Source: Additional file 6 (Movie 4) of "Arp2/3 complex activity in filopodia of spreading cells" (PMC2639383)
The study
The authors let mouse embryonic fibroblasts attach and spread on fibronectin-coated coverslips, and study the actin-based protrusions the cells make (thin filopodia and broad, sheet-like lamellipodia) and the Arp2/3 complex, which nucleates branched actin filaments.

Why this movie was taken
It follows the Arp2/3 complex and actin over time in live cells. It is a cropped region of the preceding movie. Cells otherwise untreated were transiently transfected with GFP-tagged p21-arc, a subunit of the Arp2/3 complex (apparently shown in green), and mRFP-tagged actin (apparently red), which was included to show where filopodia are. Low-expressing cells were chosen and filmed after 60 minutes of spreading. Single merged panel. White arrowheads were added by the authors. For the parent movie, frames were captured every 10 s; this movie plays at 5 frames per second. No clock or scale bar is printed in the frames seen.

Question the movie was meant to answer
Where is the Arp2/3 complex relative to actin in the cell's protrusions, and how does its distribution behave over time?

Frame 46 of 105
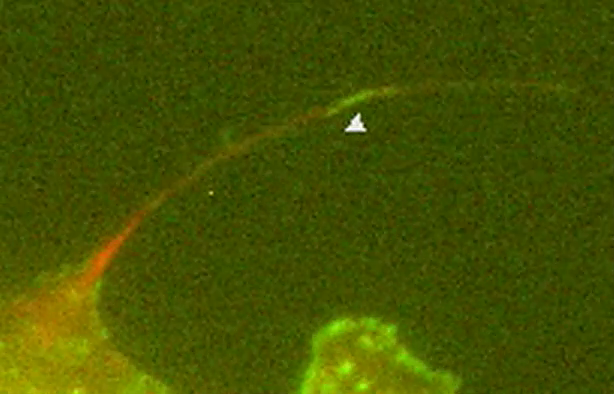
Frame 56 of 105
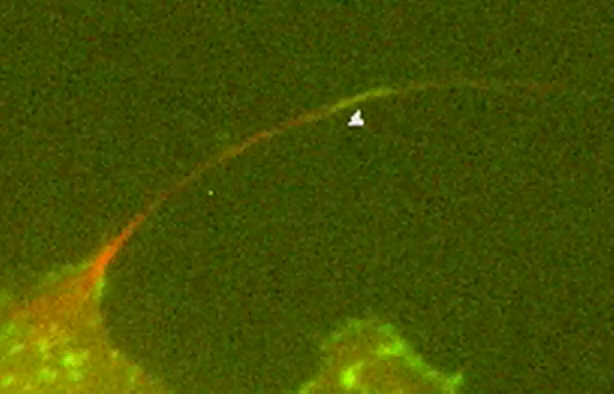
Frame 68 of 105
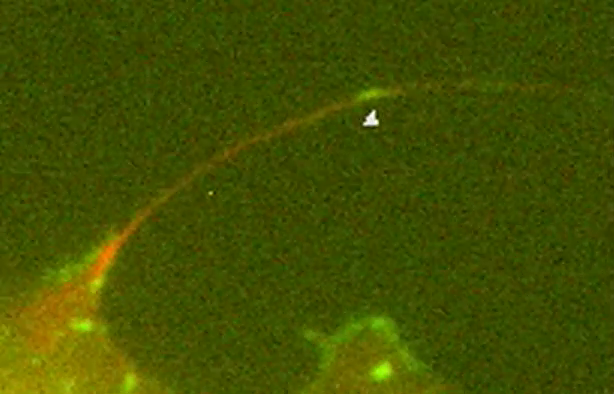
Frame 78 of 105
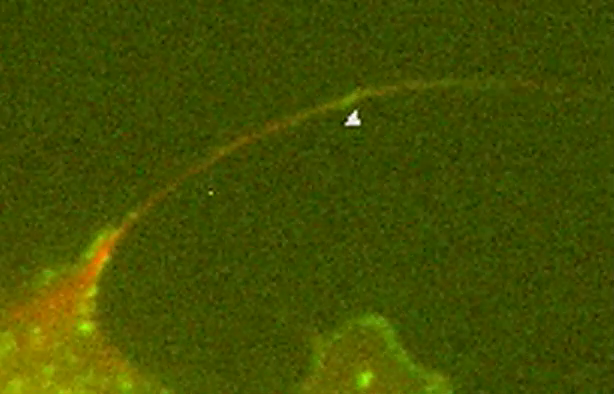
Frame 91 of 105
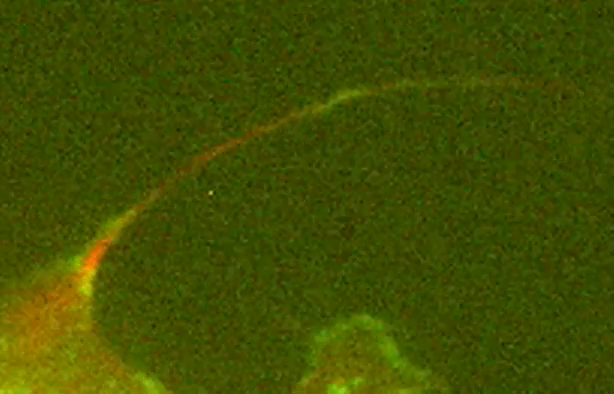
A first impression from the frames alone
The p21-arc focus and the shaft's actin texture drift toward the cell together, and both slow late. Seen: the focus steps inward from about frame 62 to 86 while faint actin texture nearer the cell drifts the same way at a similar pace. Both slow after about frame 92. Known: filopodial actin bundles undergo retrograde flow. Inference: Arp2/3 is held on the moving bundle instead of diffusing in the cytoplasm, which would make the complex a passive marker of bundle flow. The filopodium's faint outer end does not clearly shorten, so whole-process retraction is a weaker explanation.

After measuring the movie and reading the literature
Arp2/3 patch drifts inward faster than shaft actin
In one long, thin protrusion of one cell, a patch of the actin-branching Arp2/3 complex moves toward the cell at about 0.8 micrometres per minute while the outer end does not pull back; actin marks nearer the cell also move inward, but more slowly.

A long filopodium of a spreading fibroblast carries a bright patch of GFP-p21-arc part-way along its shaft. The first reader saw this patch and the shaft's actin texture drift inward together and slow together. The evidence is one filopodium in one cell. The deciding tests, marked actin and a membrane label, cannot be run on these files, and the co-variation test that could be run came out against tight coupling.

The inward drift itself is there. Between frames 62 and 86 the patch moves about 2.0 px per frame, or 0.8 um/min on the Fig 4 scale, then nearly stops around frame 86. Red texture nearer the cell also drifts inward in frames 66-91, with correlations of 0.17-0.28 against at most 0.11 on off-shaft lines. Faint signal at the outer end appears farther out late in the movie than early, so the process as a whole is not withdrawing. Cell displacement is too small to explain the patch, though it could supply a third of the slower texture drift.

"Similar pace" fails for the proximal shaft as a whole. It moves at 0.9 px per frame, and simulated textures at 2 px per frame would have read 1.9-2.3. The half next to the patch moves at 1.3, where the test cannot exclude equality; the half next to the cell moves at 0.6. Over 12 overlapping windows, patch and texture speeds do not correlate (0.02), though single-window estimates are noisy. Slowing is clear for the patch and weak for the texture. Red at the patch is not independent evidence, because red and green noise in the file are correlated.

My reading, at about even odds, is that rearward-moving actin carries the patch at least in part; a faint distal spot moving inward at 1.7 px per frame fits. A passive marker of one uniform bundle flow is not supported. The patch changes shape and gives way to new patches farther out, an earlier focus stays almost still for about 18 frames, and a focus on another filopodium of this cell moves outward. Local assembly and loss of a branched network is therefore a serious rival. A sliding membrane fold is possible, as the patch sits at a step in the shaft late on.

The paper already says puncta move in both directions and appear and disappear; I found no speed or comparison with actin there, and Fig 4 covers only the first 120 s. Cargo riding actin flow in filopodia is established. What remains is a modest new case: one measured mismatch, with its cause untested.

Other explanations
1) Local assembly and disassembly: a small branched patch shifts because it gains material at its inner edge and loses it at its outer edge. About 30%. For: changing shape and brightness, foci reappearing farther out, speed mismatch, one outward-moving focus elsewhere, and the authors' description of ruffle-like puncta that appear and disappear. Against: steady inward motion over about 25 frames and a distal spot at similar speed. Not separable here.
2) A membrane fold or kink sliding along the shaft with both colours. About 10%. For: from about frame 80 the focus sits at a visible lateral step. Untested: no membrane marker.
3) Whole-process retraction or drift as the main cause. About 5%: distal signal extends outward and displacement is at most about 0.3 px/frame. It may account for a third of the slow proximal texture drift.
4) Channel spillover: may explain red moving with green at the focus (noise correlation 0.67), so that is not independent evidence. Does not easily explain the proximal red-minus-green drift (0.3-0.9 px/frame).
5) Free cytoplasmic diffusion: does not fit a compact focus moving one way for minutes.

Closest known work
Nearest for the phenomenon: PMC2639383 (source, opened): same movie, puncta said to move both ways; no speed or comparison with shaft actin found.
Nearest for the mechanism: PMC2518865 (opened): HeLa filopodia, photoactivated actin flows inward at 2.5+-0.9 um/min and virus particles move at the same rate. Differs: external cargo, not Arp2/3; about three times faster than this focus.
PMC3281045 (opened): growth-cone filopodia and veils carried rearward; no Arp2/3 focus in a filopodium in the passages read.
PMC5651867 (opened): Arp2/3 in myosin X-induced filopodia is translocated tipward; opposite direction.
PMC2910478 (opened): uneven actin-binding proteins along filopodia; no Arp2/3 punctum velocity in the passages read.
Abstracts only, not opened: PMC2762468, PMC2538570, PMC11527427.
What is left as new: a measured speed for one Arp2/3 focus and its mismatch with proximal shaft actin.

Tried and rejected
Single-window shear (Radon) estimates: too noisy, and some off-shaft lines cross arrowheads that the authors moved with the focus. Red-threshold root tracking: unstable, so no root-relative velocity. Parent movie for shaft texture and tip: key-frame jumps about every 24 frames and block artefacts. Distal-shaft texture: correlation mostly 0.15 or less and signs inconsistent, including -0.2 and -3.6 px/frame in some windows, so only the tracked spot is used. Green proximal texture: inward 0.6 (0.4-0.9) in frames 66-91, but not independent of red. One script failed on a clip error, one returned nothing; both rerun.

